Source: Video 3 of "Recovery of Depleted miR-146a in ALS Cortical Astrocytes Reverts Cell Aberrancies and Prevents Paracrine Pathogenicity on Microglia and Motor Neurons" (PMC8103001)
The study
The authors culture astrocytes from the cortex of 7-day-old SOD1-G93A (mSOD1) mice, an ALS model, and wild-type mice for 13 days in vitro. They test two treatments of mSOD1 astrocytes, transfection with pre-miR-146a and the compound dipeptidyl vinyl sulfone (VS), on the cells and on neighbouring cell types.

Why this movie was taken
It belongs to a set of live calcium recordings in wild-type, untreated mSOD1 and treated mSOD1 astrocytes. Videos 1-4 are cited for the baseline, before glutamate is added. This one is a treated mSOD1 culture, probably pre-miR-146a by figure order and the numbering of later videos, but the text could also mean VS; no label decides. Cells carry the ratiometric dye Fura-2, excited at 340 and 380 nm. The image is pseudocoloured by the 340/380 ratio; a higher ratio means higher intracellular calcium. 40x objective, single panel. Image pairs were taken every 250 ms and the baseline lasted 5 min; the movie's playback timing is not stated, and no clock or scale bar is visible.

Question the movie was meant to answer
What are the level and the behaviour over time of intracellular calcium in these treated astrocytes without stimulation?

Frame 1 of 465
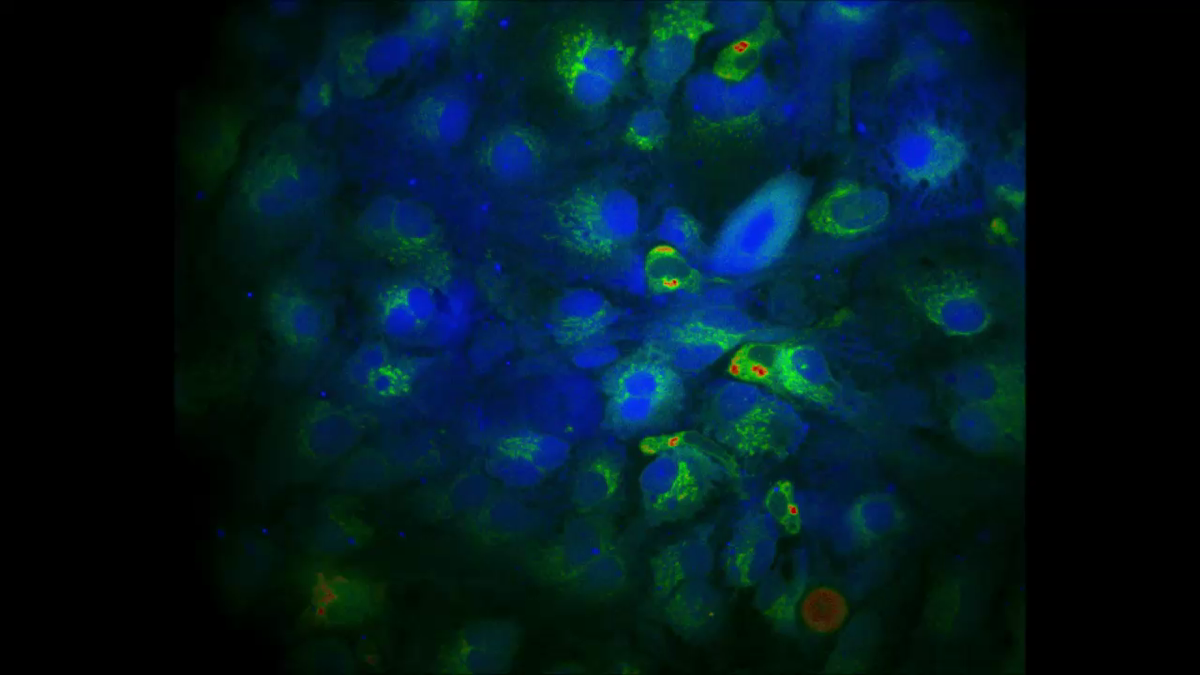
These cultured cortical astrocytes form a sheet of broad, flat cells, and the question is how well they hold their calcium at rest. Astrocytes normally keep cytosolic calcium near 100 nM by pumping it out across the plasma membrane and into the ER through SERCA; IP3 receptors release it again in transients that can spread to coupled neighbours. In other ALS models, mSOD1 astrocytes handle ER calcium abnormally, so this baseline tests whether treated cells stay quiet before glutamate arrives.

Most cells appear to be at rest: their nuclei, some of them paired in one cell, and thin peripheral cytoplasm have a low Fura-2 ratio. The ratio is higher in a granular or thread-like perinuclear zone, where ER, Golgi and mitochondria crowd. Some dye has probably entered these organelles, so that signal may not report cytosolic calcium.

A minority differ. Several small, compact cells among the flat ones have a raised ratio throughout the cytoplasm and very high juxtanuclear spots. They could be calcium-loaded, stressed astrocytes or contaminating microglia, and dye trapped in lysosomes could make the spots. A rounded, uniformly high-ratio cell near the edge of the sheet may be dying. One frame cannot separate sustained elevation from a passing transient.

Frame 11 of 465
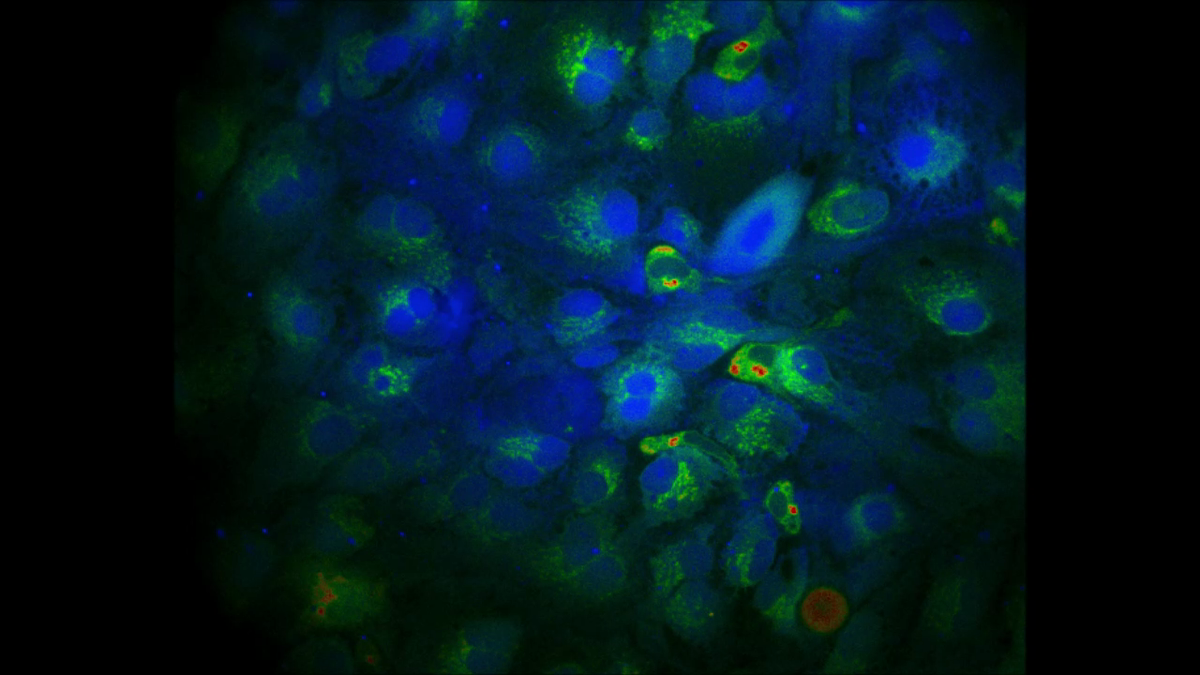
The astrocytes reveal nothing new about their calcium here, because these frames appear to repeat a single still image. Every cell margin, nucleus and juxtanuclear spot stays exactly in place, and only the fine grain sharpens across the whole field at once. The absence of a rise, fall or wave therefore says nothing yet about the balance of pumping, leak and IP3-receptor release.

The compact high-ratio cells and the rounded one keep their level and shape for the same reason. A lasting calcium load, dye trapped in organelles and a passing spike all remain possible for them.

Spontaneous astrocyte transients often last several seconds to tens of seconds and can be minutes apart, so neither oscillation nor an effect of the treatment can be judged before cells are seen at separate moments.

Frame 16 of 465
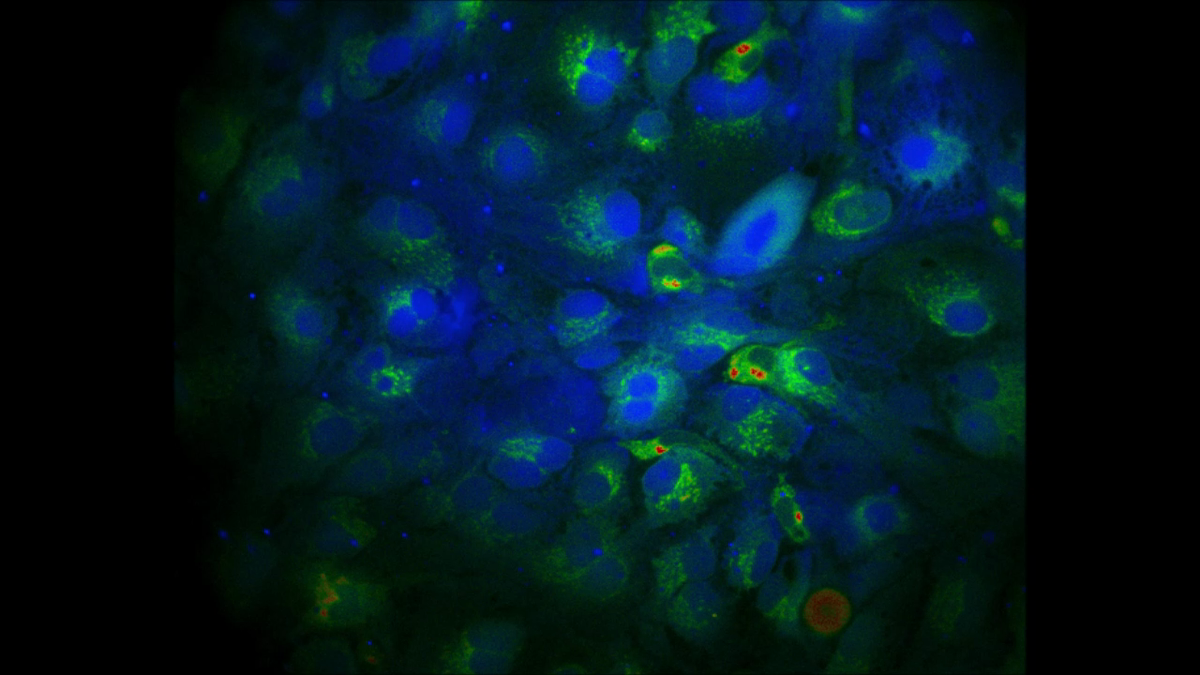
A small group of neighbouring astrocytes now has raised calcium, the first sign of activity. A slender, straight process among the flat cells has a distinctly higher Fura-2 ratio along its length. More modest increases cover the nucleus and cytoplasm of an oval, thread-filled cell near its end and the flat cytoplasm just beyond. Nuclear calcium follows cytosolic calcium, so a rise over the nucleus fits a true cytosolic rise better than trapped dye. The sites lie close enough to share a signal, but one image gives no order.

The compact cells also differ. The slender one against a large astrocyte has a pointed rather than blunt tip, with its very high spot nearer that tip, and another near the rounded cell is longer and narrower. Unconnected cells change in one step while the whole sheet shifts slightly, right after a held still image. A break in the record is therefore likelier than fast crawling, and neither the speed of the remodelling nor the start of the calcium rise can be judged.

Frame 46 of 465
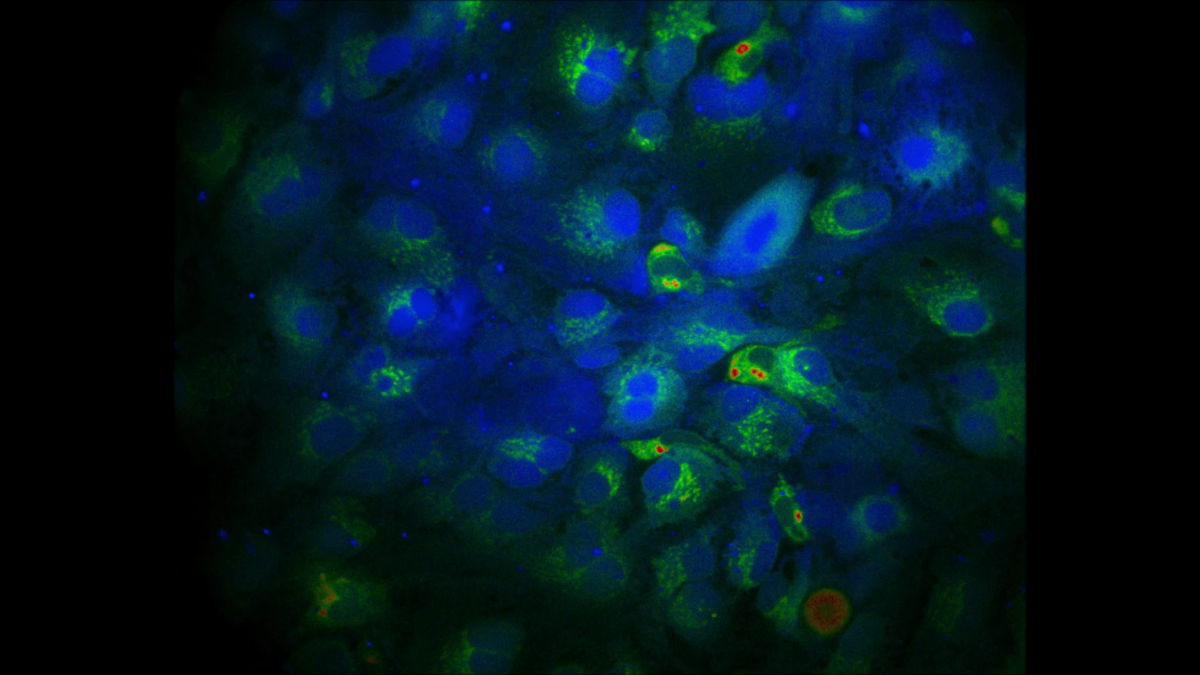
The local calcium elevation moves through a few neighbouring astrocytes and clears. The slender process falls back first. As it does, the thin, flat cell below the large oval cell and the nucleus of an astrocyte nearer the edge of the sheet rise modestly, while the oval, thread-filled cell stays raised. By the end all of them are close to rest. This staggering fits a small intercellular wave, though only one image separates the steps. In other astrocyte cultures, gap junctions and extracellular ATP carry such waves (PMC5640625); nothing here shows which acts. A thin process has much membrane for its volume, so its pumps and exchangers could clear calcium sooner than a cell body.

Each image is held for several frames. If the movie spans the 5 min baseline evenly, images are about 10 s apart and this takes about 20 s, so briefer events would be missed.

A cell at the field's edge beside the upper compact cell starts a separate rise. The compact cells keep their spots and level.

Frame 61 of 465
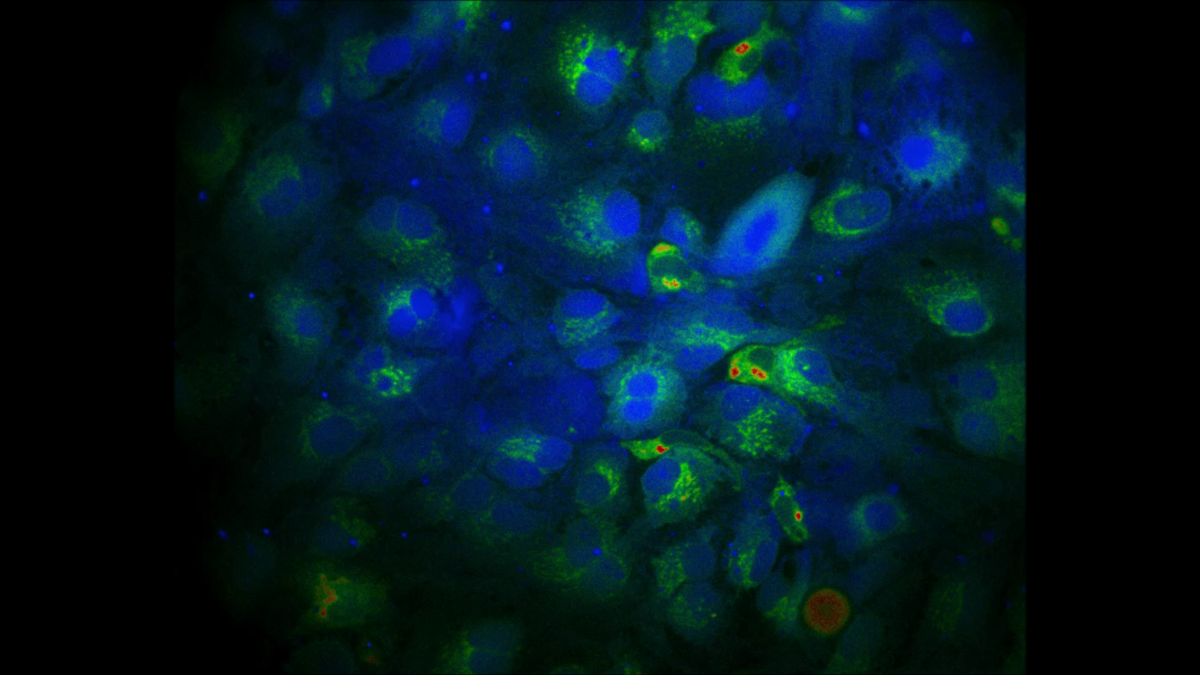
The group that carried the first elevation stays at rest: the slender process, the oval, thread-filled cell and the thin, flat cell all keep a low Fura-2 ratio. The cell at the field's edge beside the upper compact cell holds its own rise, diffusely across what is probably its nucleus, and no neighbour follows it. The culture therefore has separate sites of activity, one of them lasting more than one image. If the movie spans the baseline evenly, this interval adds only about 10 s, so slow, minute-scale oscillation remains possible.

The compact cells and the rounded one hold their Fura-2 ratio, which favours a lasting calcium load or trapped dye over transients.

Steady contrast within cells is informative too. Nuclei keep a lower ratio than the perinuclear zone, although at rest calcium normally equilibrates through nuclear pores. Organelle-trapped dye probably contributes to that difference, or Fura-2 behaves differently in the nucleus. The large oval cell is smoother, with a diffuse, moderately raised cytoplasmic ratio, so it may have a higher resting set point.

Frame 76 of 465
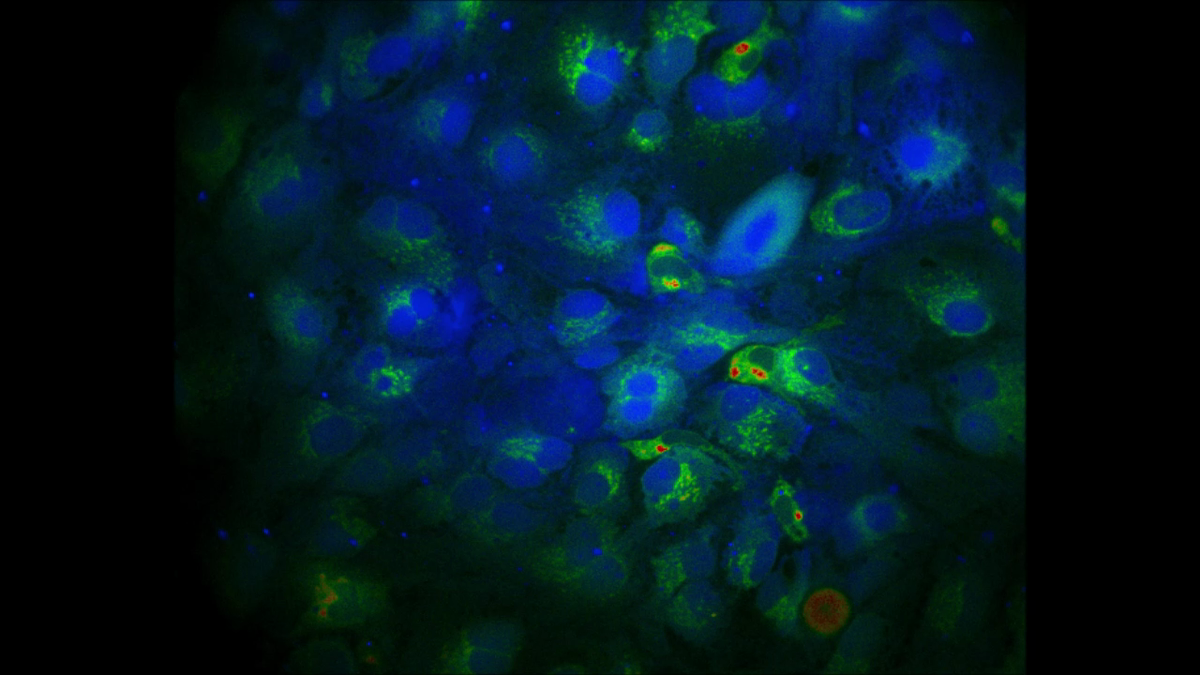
The cell at the field's edge beside the upper compact cell clears most of its raised calcium, ending an event that was visible for about 20–30 s if the movie spans the baseline evenly. The oval, thread-filled cell settles a little lower too, and the slender process stays low. No wave starts. On that assumption the record now reaches about 40 s, with a local multicellular event and a separate single-cell one so far. The large oval cell keeps its moderately raised ratio.

The perinuclear granules and threads keep nearly the same arrangement, as do the very high spots in the compact cells. Cytosolic calcium released from stores would normally spread and be cleared within seconds, so such fixed, sharply bounded signals fit dye held in organelles better than repeated local release. The compact cells show only slight changes of outline. Whether this pattern reflects the treatment cannot be judged without the untreated and wild-type recordings.

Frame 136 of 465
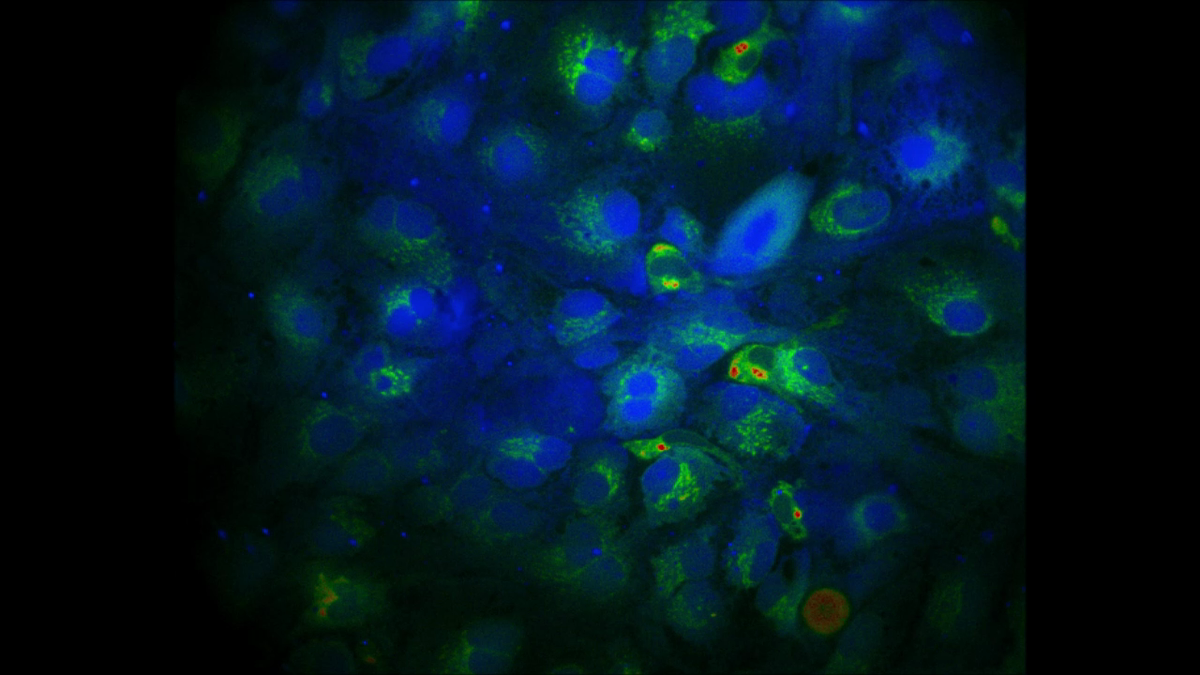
Most of the astrocyte sheet stays near rest, but a small round cell between two cells with paired nuclei has a brief, modest calcium rise early in this interval. The ratio rises diffusely over its nucleus and then fades, and no neighbour follows, so it looks like a single-cell transient. IP3-receptor release or membrane influx could produce it.

The slender process creeps up only slightly from its lowest level, without a peak. This slow drift is too weak to count as a second event. The field-edge cell beside the upper compact cell remains low.

The large oval cell keeps its moderately raised ratio, and the compact cells keep their juxtanuclear spots. The compact cell near the rounded one changes shape gradually: its narrow end broadens and extends a faint, thin sheet. That fits slow actin-driven remodelling, with no visible change in its overall ratio. If the movie spans the baseline evenly, this adds about 40 s and brings the record to about 80 s.

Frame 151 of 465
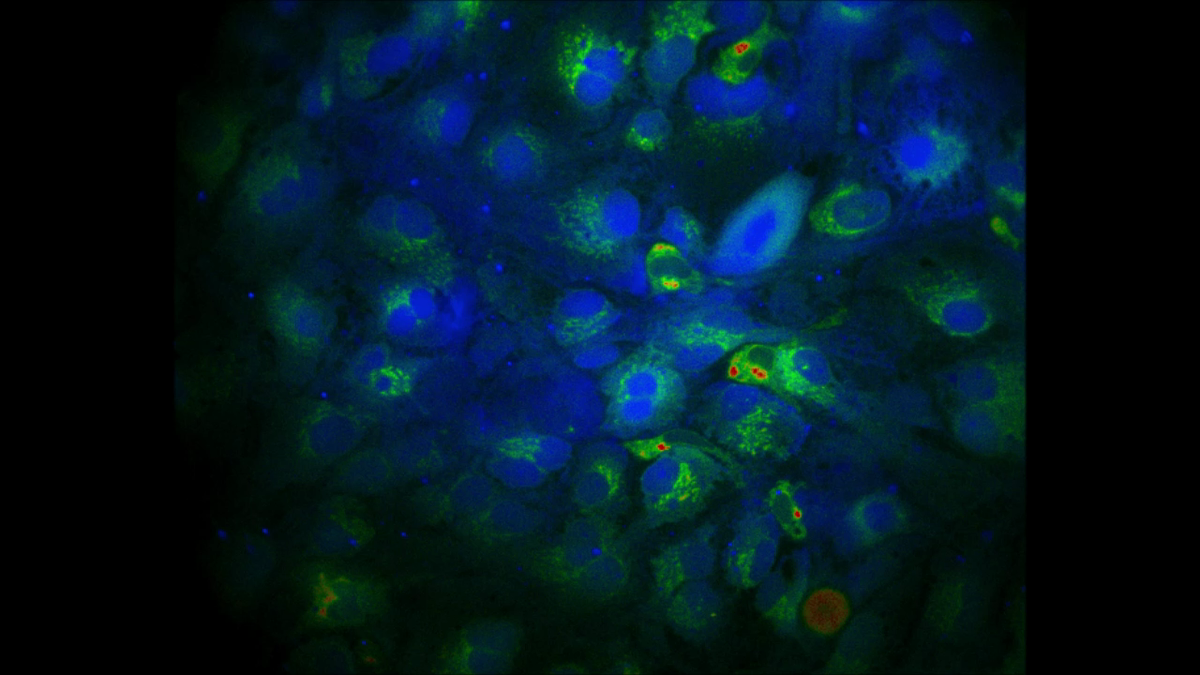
The astrocytes stay close to rest, with one faint exception. The oval, thread-filled cell beside the large oval cell gains a slightly higher Fura-2 ratio over its nucleus. The change is small, and the slender process and the thin, flat cell do not clearly rise with it, so it may be a slow drift of that cell's resting calcium rather than a transient. No wave crosses the sheet.

The slender process shows neither a peak nor a decay, which leaves no support for a second event there.

The compact cells keep their raised ratio. In the one beside the paired nuclei near the upper edge of the sheet, the two adjoining very high spots stay distinct and in place. Such fixed spots fit dye in organelles, probably lysosomes, better than calcium release, which would be expected to raise the surrounding cytoplasm too.

If the movie spans the baseline evenly, this adds about 10 s, too little to exclude slow oscillations.

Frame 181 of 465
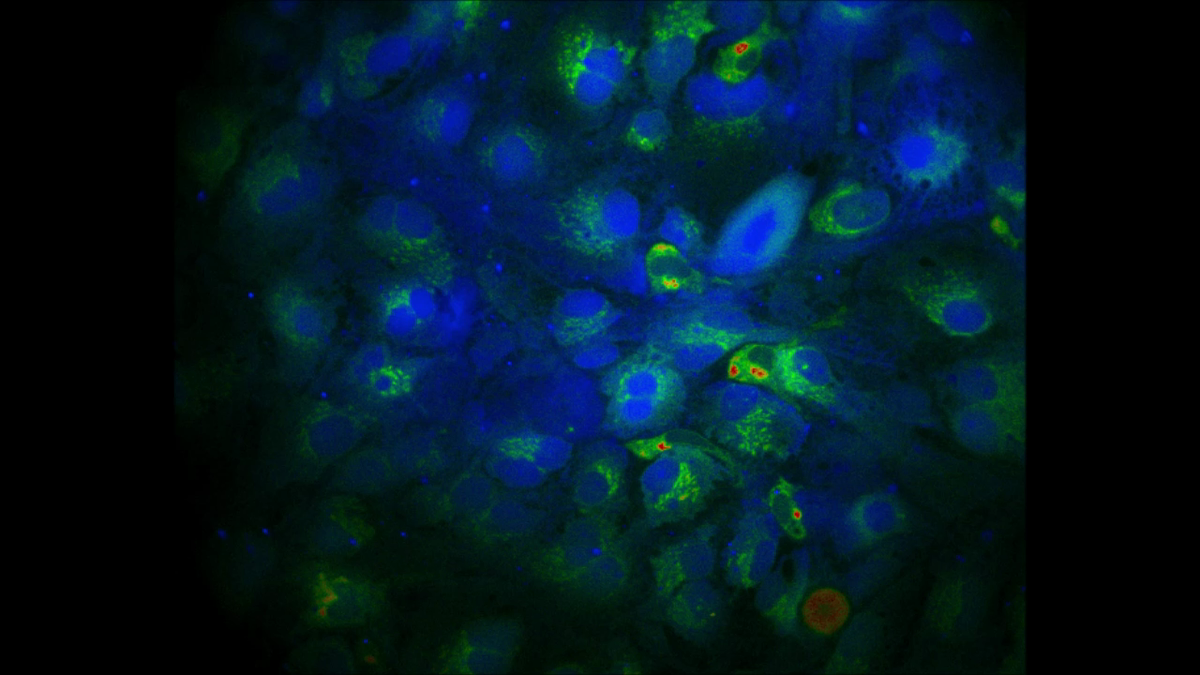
The astrocytes show only weak calcium changes. The oval, thread-filled cell beside the large oval cell keeps its slight elevation, and the nucleus of an astrocyte on the far side of the sheet may rise and fade, close to the limit of the grain. The slender process stays faint and no wave crosses the sheet. If the movie spans the baseline evenly, this adds about 20 s and brings the record to about 1 min 50 s.

The compact cells also hold their level, and their nuclei are informative. These appear to have a higher ratio than the nuclei of the flat astrocytes, though lower than their own cytoplasm. Because nuclear calcium normally follows cytosolic calcium through the pores, this hints at a truly raised resting level in addition to any dye trapped in the juxtanuclear spots. However, these nuclei are dim, so poor dye loading with autofluorescence, or light from cytoplasm above and below, could also raise their apparent ratio.

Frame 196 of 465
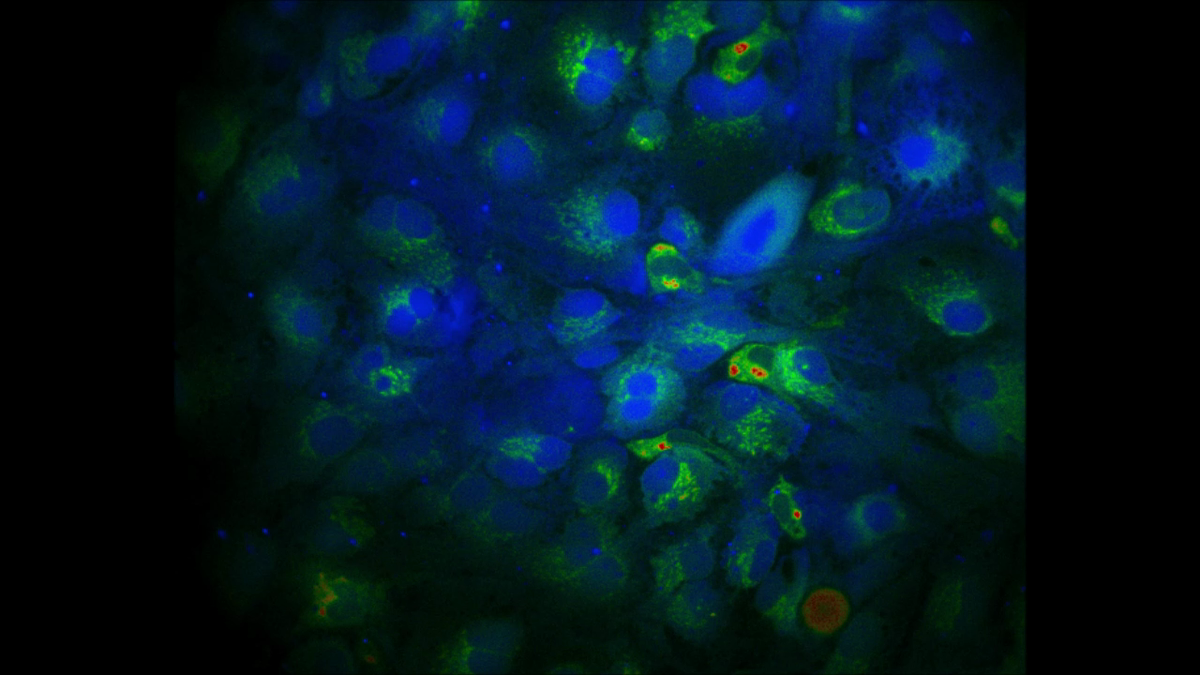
Calcium rises together in several neighbouring astrocytes, a second coordinated event. The slender, straight process regains a higher Fura-2 ratio along its length. The oval, thread-filled cell near its end rises over nucleus and cytoplasm, and so does the thin, flat cell below the large oval cell, which was almost lost in the background. The oval, thread-filled cell lies between the other two sites, so together they form a chain of neighbours. Nuclear calcium follows cytosolic calcium, so diffuse nuclear rises fit true transients better than organelle-trapped dye, and nearby granules stay equally sharp.

The same cells took part in the first event about 2 min earlier, if the movie spans the baseline evenly. Recurrence in the same group suggests coupling through gap junctions or released ATP, although all three rise within one image, so their order is not resolved.

The small round cell between two binucleate cells and the field-edge cell beside the upper compact cell also rise. The compact cells keep their ratio and spots.

